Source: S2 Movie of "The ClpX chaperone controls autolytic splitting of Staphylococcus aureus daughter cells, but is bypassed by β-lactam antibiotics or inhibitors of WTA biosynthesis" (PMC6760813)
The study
The authors compare S. aureus wild type with mutants lacking the chaperone ClpX, using growth tests and light and electron microscopy, to ask what ClpX does in growth and cell division and how antibiotics that act on the cell wall affect the mutant.

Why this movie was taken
ClpX from other bacteria binds FtsZ, the protein that forms the division ring (Z-ring), so the authors filmed FtsZ in live cells. Left panel: wild type, strain 8325-4 (labelled SA8325-4). Right panel: its clpX deletion mutant (labelled SA8325-4, ClpX). Both carry a plasmid expressing FtsZ-eYFP, induced with 100 µM IPTG, and grow on a semi-solid TSB-polyacrylamide pad at 30°C. Yellow is FtsZ-eYFP (deconvolved), overlaid on phase contrast (grey), in which the cells appear dark. One frame every 4 min; the printed clock (h:min) runs from 00:00 to 04:36. Scale bar 1 µm according to the caption.

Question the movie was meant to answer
Where is FtsZ in the cells, how does its pattern change over time as they grow and divide, and how do the two strains compare?

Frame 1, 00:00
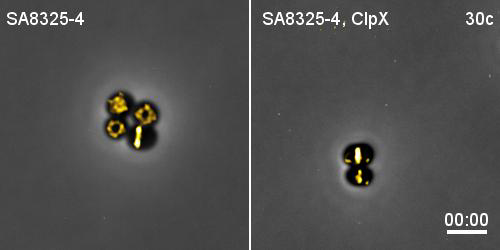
*Staphylococcus aureus* is a round bacterium that divides by building a cross-wall (septum) through its middle, usually at right angles to the previous one. FtsZ, a tubulin-like GTPase, polymerises at midcell into the Z-ring, which recruits the enzymes that synthesise septal peptidoglycan. In normal division, the ring narrows as the septum grows inward, then FtsZ disperses and reassembles in the daughters. ClpX is an ATP-driven unfoldase that feeds proteins to the ClpP protease and can also act alone. Because it binds FtsZ in other bacteria, losing it might alter ring assembly, placement or turnover, or act on division by another route. FtsZ-eYFP comes from a plasmid, probably on top of native FtsZ, so extra FtsZ could itself affect the pattern.

The wild-type cells have FtsZ in several arrangements: two hold open, beaded rings seen face-on, one has a bright band, probably a ring seen edge-on, and one has a patchy network, perhaps an assembling or tilted ring. The paired mutant cells also place FtsZ at midcell, so ClpX is not strictly required for this. Their bands lie perpendicular to the junction between them, as expected for alternating planes. The lower band is shorter and patchier, and both cells have small peripheral foci, but one frame cannot separate a defect from cell-cycle stage.

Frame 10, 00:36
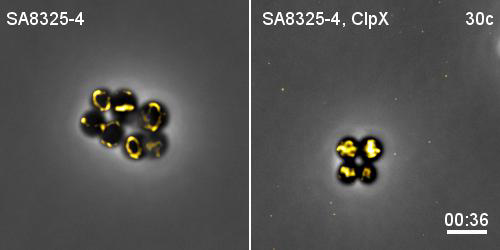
Both strains hand FtsZ from the finishing septum to the next division plane. In the wild-type cell with the edge-on band, FtsZ appears around the periphery of both halves while the band persists; the band then gives way and one daughter carries a face-on ring by 00:24. The initial face-on rings collapse into patches, then give way to new bands and foci. Between 00:24 and 00:28, a single frame interval, the wild-type cells resolve abruptly into side-by-side pairs carrying new rings. Probably daughters stacked above one another popped apart and swung into view, as is known for this species.

The mutant's two cells become four by about 00:12, and by 00:20 each holds a ring facing us, at right angles to the previous planes. These rings narrow and give way to compact, irregular patches by 00:36, so FtsZ assembly, reuse and constriction do not require ClpX, though septum closure is not directly visible. The mutant's early peripheral foci were therefore probably next-round assembly, and the wild-type patchy network more likely a closing ring than an assembling one.

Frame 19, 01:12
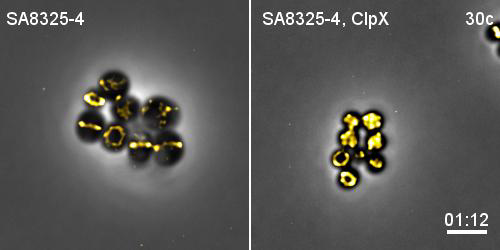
The mutant completes another division round, running ahead of most wild-type cells here. Its four cells become about eight by 00:44, most carrying new FtsZ rings. The four cells farthest from the lagging lineage narrow theirs almost in step, close them to compact discs by 01:04, then spread FtsZ into irregular networks, probably redistribution toward the next plane. The other lineage still has open rings or patches, so timing varies within one clone. Rings first complete at 00:12–00:20 recur from 00:44, after roughly 30 minutes, so constriction and FtsZ recycling continue without ClpX. The mutant cells are clearly smaller than the wild type, with only about 60% of the projected area per cell near 00:56, although the founders of both strains covered similar areas; this suggests that they divide after less growth.

Wild-type cells follow the same cycle asynchronously. One cell keeps its septal band while FtsZ forms a new peripheral arc, then resolves into two ringed daughters whose rings shrink to patches. A neighbouring ring collapses and scatters into foci as its cell enlarges, whereas another persists throughout. Elsewhere, paired foci become continuous bands, probably edge-on rings assembling or narrowing.

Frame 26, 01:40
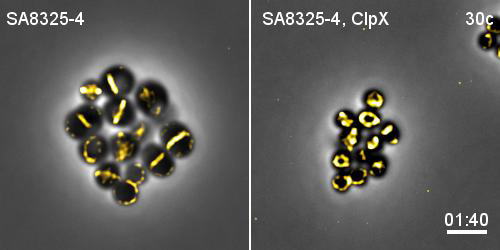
Wild-type FtsZ leaves the finishing septum before the daughters part. In one cell near the colony edge, peripheral FtsZ appears at 01:32 while the septal band is intact; by 01:40 the halves have split into two cells with rim arcs and no band. Peripheral foci in three neighbours that still hold bands suggest they are near the same transition. The abrupt splits here and at 01:20, each within one frame interval, fit crack-like popping of the peripheral wall described in this species. Two face-on rings close to patches within about 16 minutes, while elsewhere a network condenses into two foci and then a continuous edge-on ring by 01:32.

The mutant reaches about 11 cells. Two networked cells resolve into four daughters that re-form rings or bands, supporting redistribution, while two former near-synchronous partners stay patchy. One ring narrows only slowly over 28 minutes, but a wild-type ring also persists, so ClpX loss cannot yet be blamed.

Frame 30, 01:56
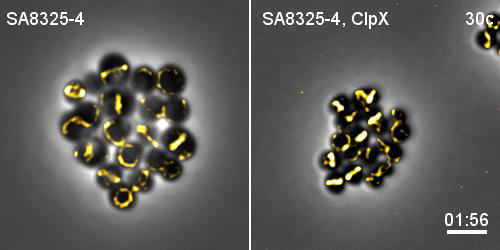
Wild-type cells now release daughters in a burst and show how FtsZ reaches the next plane. The three cells noted with bands plus peripheral foci diverge: in one, the band bends and a rim arc forms by 01:44, then two daughters resolve by 01:48; another keeps its band joined to an arc around one half; the third still holds its band, now shorter, as expected of a constricting ring. Two networked cells also split by 01:48 into daughters with rim arcs, so those networks were probably FtsZ leaving a finished septum. In the topmost cell, the old band shrinks to a focus, which a new band links to an opposite focus by 01:56. Elsewhere, a rim arc closes into a ring by 01:48 and collapses within another 8 minutes.

In the mutant, a ring that re-formed about 01:28 closes to a disc by 01:48–01:52, but the slow ring at the left edge still has an opening at 01:52, an hour after it formed, so rings in one clone close at very different rates. Between 01:52 and 01:56, several cells rearrange abruptly, giving about 16 small cells with new bands and arcs. This suggests that the mutant's daughters can separate suddenly too. A bright, irregular band now lies where the slow ring was.

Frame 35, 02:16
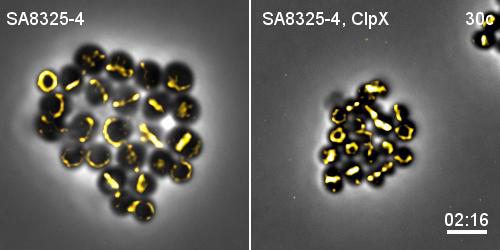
A wild-type cell near the bottom of the colony runs through most of a division. Its open ring tightens to a patch by 02:04, FtsZ spreads into a star and then a network, and two daughters resolve by 02:16, one already with a rim arc. The topmost cell splits by 02:00 into two daughters with face-on rings; one ring closes steadily and breaks into foci over 16 minutes, as expected of FtsZ leaving a nearly complete septum. Below them, daughters that part by 02:04 carry paired foci that thin bands then link. Other wild-type rings and bands barely change, so timing remains uneven.

In the mutant, rings and bands keep re-forming, but an edge cell loses its bright FtsZ band by 02:04 and turns into a pale ghost without FtsZ by 02:08, which persists. It probably lysed, losing its cytoplasm, perhaps as daughters separated. This hints that ClpX loss endangers wall integrity rather than Z-ring formation, although this is one cell.

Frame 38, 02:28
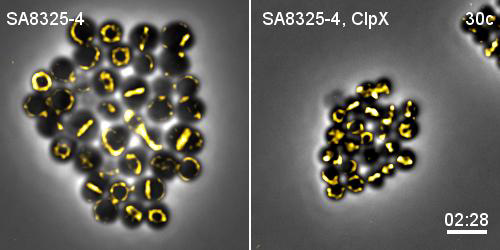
Wild-type cells release another burst of daughters, and FtsZ arrives in them at different stages of the next division. All four cells along the top edge split: one by 02:20, the others between 02:24 and 02:28. One pair carries rim arcs, another two face-on rings where a single tilted ring was visible, so daughters probably swung out of a stack with at least one ring already built. Below them, a septal band shortens to a focus at the daughters' junction as foci appear around one daughter's rim, consistent with handover from a closing septum. The brightest ring at the left edge and the bright band at the right edge barely change. Excess FtsZ-eYFP may stall those cells, since overproduced FtsZ blocks division in other bacteria.

In the mutant, two face-on rings close to discs by 02:24, and one then spreads into a ragged star. At the lower edge, two banded cells become four with rim arcs. The ghost persists without a clear second lysis, so the cycle continues in the survivors.

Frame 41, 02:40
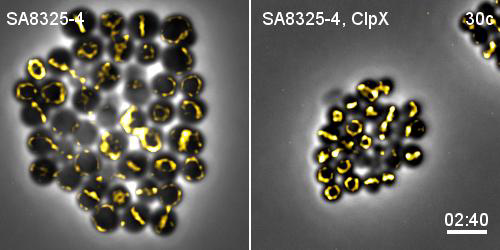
Wild-type cells release FtsZ from closing rings before daughters are seen to part. At the lower left edge, an open ring collapses to a patch by 02:32 and FtsZ spreads into a faint network by 02:36; at 02:40 the cell still appears single, with faint central signal and a new rim focus, so FtsZ is leaving the old plane ahead of separation. A cell with a rim arc appears beside it, probably released by a neighbour. In the top two rows, sister rings collapse together by 02:32 into ragged networks, so sisters can keep in step. Elsewhere, rim arcs close into rings, and paired foci become joined by a thin band. Two banded interior cells give way to pale cells with little FtsZ; these probably swung out of focus after splitting, so FtsZ loss cannot be inferred. The bright left-edge ring still persists.

In the mutant, lower-edge daughters with rim arcs now carry closed, face-on rings, showing that ClpX is dispensable for this assembly step. A right-edge ring collapses to a star, then gives way to a band. Some interior cells look pale, but crowding or defocus prevents calling this lysis.

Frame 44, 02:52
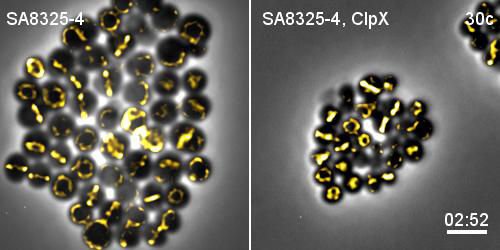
Wild-type cells rebuild FtsZ at new division planes, showing that the pale interior cells had not permanently lost it. One pale cell has a rim arc by 02:44; two neighbours carry arcs by 02:48, and the upper one's arc is nearly a ring by 02:52. Defocus, dispersed FtsZ or both could explain their earlier dimness. At the lower left edge, the cell that had dispersed its FtsZ resolves into two by 02:44, and both daughters link paired foci into bands by 02:48, so reassembly follows within minutes. Another networked cell likewise gathers FtsZ into opposite foci and then a band by 02:48. Near the right edge, a ring narrows steadily to a patch within about 12 minutes. The brightest interior cells keep thick, irregular FtsZ masses without visibly dividing, consistent with a possible effect of FtsZ excess.

In the mutant, lower-edge rings shrink into compact patches or much narrower rings, so constriction follows the assembly seen earlier. Beside the pale ghost, a banded cell shrinks its band to a patch by 02:48 and loses nearly all of it by 02:52 while lengthening and staying dark, as expected if FtsZ leaves a finishing septum; it has not lysed.

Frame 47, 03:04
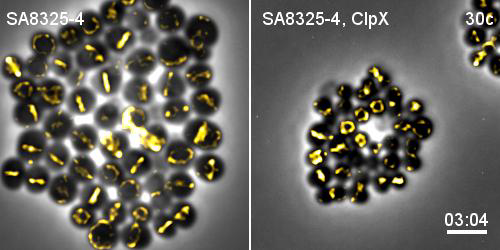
Wild-type cells are rebuilding Z-rings while neighbours close theirs. Beside the brightest interior cells, scattered FtsZ gathers at opposite edges by 02:56 and becomes a continuous midcell band by 03:04. Near the right edge, one pale cell reaches the linked-foci stage while its neighbour still has only two strong foci. These foci are probably the edges of a ring seen side-on, where more FtsZ lies along the line of sight. At the bottom, two face-on rings tighten together over about 8 minutes. The bright left-edge ring appears abruptly as a band at 02:56, as the cell shifts outward; it probably rolled edge-on, so this is not evidence of constriction. The thick interior masses still fail to resolve.

The mutant releases daughters mainly between 03:00 and 03:04. Its top banded cell and some lower-edge cells abruptly rearrange into smaller cells with patches or bands, while two face-on rings appear beside the central gap. Sudden separation therefore recurs without ClpX. The ghost remains, with no clear second lysis.

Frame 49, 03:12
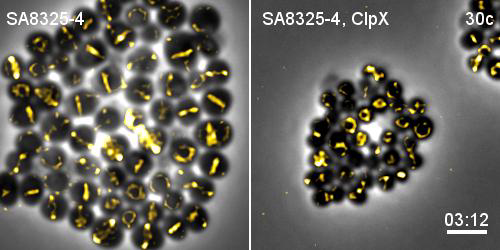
Wild-type cells now carry edge-on rings from assembly towards constriction. Near the right edge, the cell with two isolated foci links them with an arched FtsZ band by 03:08; by 03:12 the foci lie closer together, suggesting the ring is already narrowing. This supports the linked-foci stage as an assembling ring. Below, a band shortens steadily, and a tilted ring narrows while its cell stays round, as expected if the septum grows inward beneath an intact outer wall. At the bottom, a large ring breaks into a patchy network. At the lower left, banded cells give way to daughters with arcs, foci or little FtsZ, so handover continues. The thick interior masses still do not resolve.

In the mutant, rings beside the gap become smaller or more filled, and a lower-edge band shrinks to a compact patch. A large right-edge cell completes its rim ring, while a neighbour's patch spreads into a star. FtsZ assembly and constriction therefore continue without ClpX. Near the top, however, a dark cell released with an FtsZ patch about 03:04 turns into a pale body with only a trace of FtsZ by 03:12 while its neighbours stay dark. This is probably a second lysis, soon after daughter separation.

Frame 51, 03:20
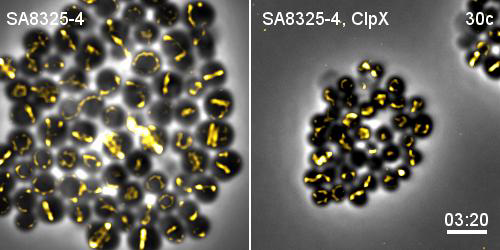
Wild-type cells show both ends of the FtsZ cycle here. Near the lower-left edge, a short septal band shrinks further by 03:16, then two daughters with faint rim arcs occupy its place by 03:20. FtsZ therefore probably leaves the closing septum and assembles at the next plane within minutes. In another cell, the band gives way to a compact patch between two pale daughters, then to arcs that run along both rims as an S. Nearby, thinly linked foci fill into a solid band, while higher up scattered arcs join into a wide ring. The bright right-edge band resolves into two parallel bands, perhaps extra rings from excess FtsZ or FtsZ on either side of a septum.

In the mutant, rings beside the gap collapse to patches, the large right-edge ring narrows to two facing bars by 03:20, and lower-edge cells form new rings. The pale body near the top keeps isolated FtsZ foci at 03:16, so a collapsed cell need not lose all its FtsZ at once. In the neighbouring mutant colony, a dark, banded cell turns pale and FtsZ-poor by 03:16 while adjacent cells hold their places, so it probably lysed too rather than being displaced.

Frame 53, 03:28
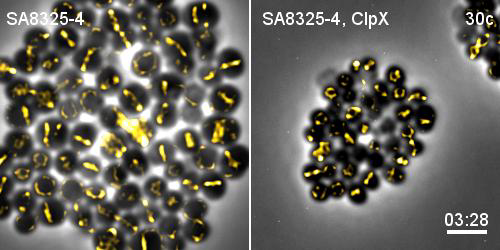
Wild-type cells show the whole FtsZ handover within 8 minutes. Near the right edge, a compact midcell patch breaks into faint foci by 03:24, and by 03:28 two pale cells occupy its place, one with a rim arc, as expected if FtsZ disperses from a closing septum just before daughters separate. Its left neighbour is at the opposite stage: nearly empty of FtsZ at 03:20, it gathers opposite foci by 03:24 and links them by 03:28. Above it, a band shortens while faint FtsZ appears at both flanks. The doubled right-edge bands lose their sharpness as foci appear around both halves, which favours FtsZ flanking a septum over extra rings, though excess FtsZ remains possible.

In the mutant, rings and bands still form, and the large right-edge cell's two facing bars give way to one short band by 03:24. Beside the central gap, a dark cell with an FtsZ patch is replaced by a greyer cell with almost no FtsZ by 03:24. It remains darker than the edge ghosts, so defocus or FtsZ dispersal explains it as well as lysis does.

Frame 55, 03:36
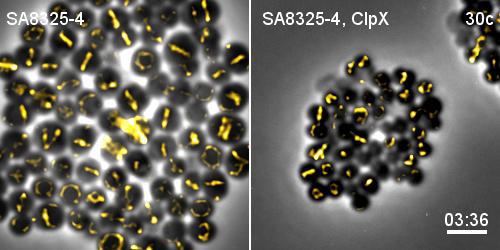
Wild-type cells build rings in new daughters while neighbours close theirs. At the lower left, a pale cell with barely any FtsZ gains a beaded ring by 03:32 and a nearly continuous one by 03:36. Near the right edge, a partial ring closes, whereas two small neighbouring rings at the far left collapse into ragged stars. In the bottom cell, the network becomes an open ring by 03:32, so it was more likely an assembling or tilted ring than FtsZ leaving a septum. The doubled right-edge bands persist without a split.

In the mutant, the large right-edge cell keeps a short band at 03:32, displaced toward one end, then resolves by 03:36 into two clearly unequal cells with only faint FtsZ between them. Loss of ClpX may therefore loosen septum placement, although an unevenly grown or tilted cell could also give this shape. A lower-edge band shrinks to a patch, while a neighbour loses its shrinking patch yet stays dark, arguing against lysis there. The grey cell beside the gap darkens again, alongside another grey cell, so defocus or shifting is the likelier reading there too.

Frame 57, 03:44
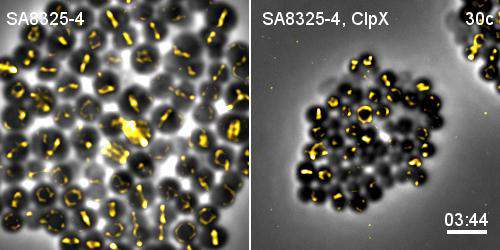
Wild-type cells again show FtsZ leaving a finishing septum while neighbours build new rings. Beside the thick interior masses, a midcell band thins by 03:40 and gives way to two pale cells, one with a faint rim arc, by 03:44. A right-edge cell's straight band is likewise replaced by a curved rim arc in paler cells, so release probably occurred within one frame interval. Below, two isolated foci become thinly linked by 03:40 and a solid band by 03:44, as in earlier assembling rings. Two lower-left rings narrow gradually, so FtsZ constriction looks slower than daughter release. The doubled right-edge bands persist.

In the mutant, an irregular ring above the gap becomes a clear, closed face-on ring, through assembly or tilting. A dark lower-edge cell with little FtsZ gains rim signal by 03:44, so it probably survives. At the upper right, a dark, widened cell with a midcell band at 03:36 is replaced by a pale, FtsZ-poor body by 03:40 while the cells beside it hold their places. It probably lysed, and because it was two-lobed around its band, it probably did so while dividing.

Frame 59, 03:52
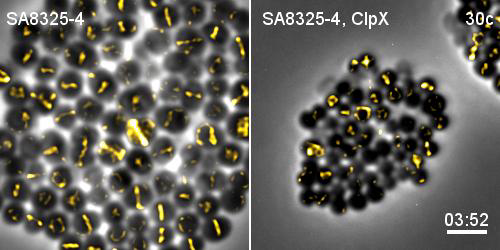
Wild-type cells hand FtsZ from closing septa to new planes at several stages. Near the right edge, a compact patch becomes a tapered band with foci along one flank by 03:48, then a band facing a peripheral arc, while the cell remains undivided. Beside the thick masses, a midcell band fades as a rim arc appears in one half, again before separation. Higher up, a network dims, leaving rim foci by 03:48; two pale cells occupy its place by 03:52, so that network was probably FtsZ leaving a finished septum. The daughter that had only a faint rim arc at 03:44 already carries a midcell band. The thick interior masses now show clearer bars, suggesting that excess FtsZ has not prevented organisation there.

In the mutant, the ring above the gap stays open, whereas a left-edge band gives way to two dark cells with little FtsZ. Just below them, a dark cell with FtsZ arcs is replaced by a pale area by 03:52, possibly another lysis. Lower-edge cells also lose most signal yet stay dark, favouring FtsZ dispersal between rings there.

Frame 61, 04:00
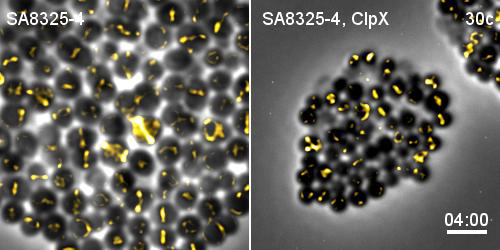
Wild-type cells show the handover at successive steps. Beside the thick interior masses, a large cell's midcell patch becomes a short band by 03:56; by 04:00 two daughters occupy its place, with a residual patch at their junction and faint FtsZ around one rim. Some FtsZ can therefore remain at the old division site as the daughters resolve. Above it, a pale cell with little FtsZ gathers opposite foci, while to the lower right two foci become joined by an arched band by 04:00, matching earlier ring assembly. A linked-foci cell first fills into a solid band, which then shortens slightly, perhaps as constriction begins. The thick masses persist.

In the mutant, the dark lower-edge cells regain faint rim FtsZ by 03:56 and foci or short bands by 04:00, strengthening the view that they were between rings, not lysed. The ring above the gap tightens, then becomes a crescent, while the large right-edge cell concentrates its faint rim signal into a thick band, through reassembly or tilting. No new lysis is clear.

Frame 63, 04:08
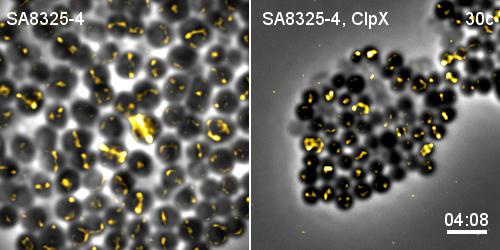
The mutant completes a division in the large right-edge cell, showing that its reassembled midcell FtsZ can progress to separation without ClpX. The thick band shortens slightly by 04:04; by 04:08 two dark cells lie side by side with a smaller FtsZ bar at their junction, so some protein remains as the daughters part. Above the gap, faint rim signal becomes a face-on ring by 04:04, then breaks into arcs and foci. Two banded cells beside the gap give way between 04:04 and 04:08 to a pale, elongated body with a bright focus nearby. They may have lysed, but the neighbouring colony pushes in at the same moment, so displacement could explain their disappearance.

Wild-type cells continue asynchronously: a left-edge network condenses into linked foci, while a band right of centre gives way to scattered foci in an elongated cell, probably as FtsZ leaves its septum. The lower thick mass sharpens into a bar, but the brightest one persists.

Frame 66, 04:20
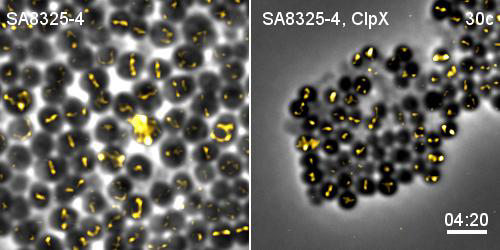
Wild-type cells show how quickly FtsZ moves between planes. Left of the brightest interior cell, one nearly empty of FtsZ at 04:08 gains opposite foci by 04:12 and a thin link by 04:16, while its neighbour's two patches fuse into a solid band. Below, linked foci fill in by 04:12, then shorten to a thick patch by 04:20, consistent with assembly running into constriction. Up and left, a midcell patch splits into two faint linked foci, and two daughters with weak junction and rim signal resolve by 04:16, so FtsZ is mostly dispersed by release. At the lower right, a face-on ring abruptly gives way to aligned straight bands across adjacent cells, probably through rolling.

Mutant cells keep constricting rings but also collapse. A lower-edge face-on ring becomes a ragged star by 04:20. Above the gap, the crescent-bearing cell leaves only foci in a pale body by 04:16 and none by 04:20, a probable lysis. The lower-left corner cell loses its band and becomes a pale, two-lobed body by 04:20, probably failing as it divided. Of the large cell's daughters, one stays dark without visible FtsZ, while its sister turns grey, through defocus or lysis.

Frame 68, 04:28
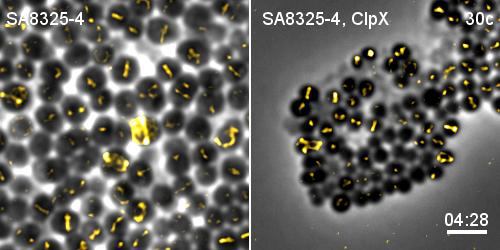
Wild-type cells combine septum completion with release and handover. Below and right of the brightest cell, two unequal foci give way to a short midcell band by 04:24; by 04:28 two overlapping daughters occupy the place, with a small FtsZ patch near their junction, so some protein again outlasts release. Just above the brightest cell, a midcell band fades to a weak arc by 04:24, then scattered foci and short bars appear in both halves, as expected of FtsZ leaving the old septum. To its upper right, foci fill into two parallel bands that then turn together, probably because the whole cell rotates; they may be FtsZ flanking a septum or extra rings. The thick mass persists.

In the mutant, several lower-edge banded cells give way to smaller, dark cells with little FtsZ, mostly within one frame interval each, consistent with daughter release. Beside the pale lower-left corner body, however, a dark cell with a bright band at 04:24 is replaced by a pale, FtsZ-free body by 04:28, probably another lysis. At the top, patchy cells gain brighter foci and a beaded ring, so reassembly continues without ClpX. The large dark cell between the colonies still lacks visible FtsZ.

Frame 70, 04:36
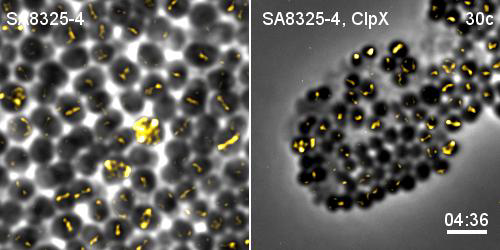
Wild-type cells release FtsZ from old septa and reuse it. In the two overlapping daughters below and right of the brightest cell, the residual junction patch disappears by 04:32, so FtsZ that outlasts release disperses soon after. The cell just above the brightest one resolves into two by 04:36; one daughter already has linked opposite foci, while the other is pale. To its right, the doubled bands merge into one, favouring a tilted ring closing or turning edge-on over extra rings. The brightest mass remains disorganised.

In the mutant, the lower-edge star compacts by 04:32, then two dark cells share a small patch at their junction. At the upper left, one of two banded neighbours turns pale and FtsZ-poor by 04:32 and stays so, while the other remains in place and narrows its band to a junction focus by 04:36. Loss in place points to lysis rather than displacement.

Overall, FtsZ cycles through assembly, constriction and reuse in both strains. The mutant's smaller cells and repeated probable lysis of cells carrying FtsZ bands or patches suggest that ClpX acts mainly on septum completion or daughter separation, which FtsZ imaging cannot settle.

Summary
*S. aureus* divides by building a septum guided by an FtsZ ring. As the septum closes, FtsZ leaves it and reassembles at the daughters' next division planes. Both strains ran this cycle repeatedly. Wild-type cells went from four at 00:00 to roughly 25 at 02:16, then outgrew the field. FtsZ gathered as opposite foci or rim arcs, joined into rings or bands, narrowed to patches, then dispersed through stars and networks. Daughters often resolved within one 4-minute interval, with FtsZ sometimes reaching the next plane first (01:32–01:40).

The clpX mutant went from two cells to about eight by 00:44 but reached 16 only by 01:56. It formed and closed rings throughout, but its cells were smaller. Total cell area grew about fivefold in both strains by 02:16; over the next 24 minutes it rose about 1.5-fold in the wild type but 1.2-fold in the mutant. One mutant edge cell lysed at 02:04–02:08, and from 03:12 several more dark, FtsZ-bearing cells turned pale in place (03:12, 03:16, 03:40, 04:16–04:32). Both strains kept a few bright, disorganised FtsZ masses.

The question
The movie answers this partly. FtsZ localises at midcell in both strains (00:00) and cycles through assembly, constriction and reuse. The clearest frames are 00:12–01:04 for the mutant and 01:32–01:48 and 02:28–02:40 for wild type. ClpX is therefore not required for Z-ring formation or constriction, and most rings were well placed, although one mutant cell divided into clearly unequal daughters (03:36). One mutant ring was still open about an hour after forming (01:52), but some wild-type rings persisted too, so no consistent FtsZ defect emerged. In *E. coli*, too, rings look normal without ClpX, although their FtsZ exchanges more slowly (PMC5256927), which 4-minute frames cannot test. Late on, FtsZ signal covered less of the cells, falling from about a third to a twelfth in the mutant and a sixth in wild type; bleaching, focus or display may contribute. Viewing angle, crowding, plasmid-expressed FtsZ-eYFP and few founder cells limit the comparison. Septum synthesis and wall splitting were not labelled.

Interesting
First, mutant cells are smaller, with about 60% of wild-type projected area per cell near 00:56. Losing ClpX may uncouple daughter splitting from growth. In another strain, lack of ClpXP activity raises the wall amidase Sle1, speeds splitting and shrinks cells, and deleting *sle1* restores their size (PMC7187620). The size difference is clear here, but its cause is not shown. Single-cell volume measurements in clpX, clpX sle1 and complemented cells could test this.

Second, mutant cells repeatedly become lasting ghosts, several just after carrying a septal band, and two as two-lobed cells (03:40, 04:20). Daughters might split before their septum is complete. I am confident of lysis at 02:08, 03:40 and 04:32, less so of crowded cases and of the mechanism. No comparable ghost was noticed at the wild-type edge while it was in view, and pale wild-type interior cells regained FtsZ. Propidium iodide, septal-wall labelling and electron microscopy could test it. In the authors' S1 movie, clpX cells of strain SA564 lag far behind wild type and grow better with low oxacillin, so repeating this FtsZ movie with oxacillin would be telling.

Third, wild-type FtsZ can reach the rim before daughters part (01:32–01:40), so the next plane may be selected before separation. The order is well supported, but whether molecules move directly from the old ring is unknown. Photoconvertible FtsZ could trace them, and blocking splitting would show whether separation is needed for new-ring assembly.

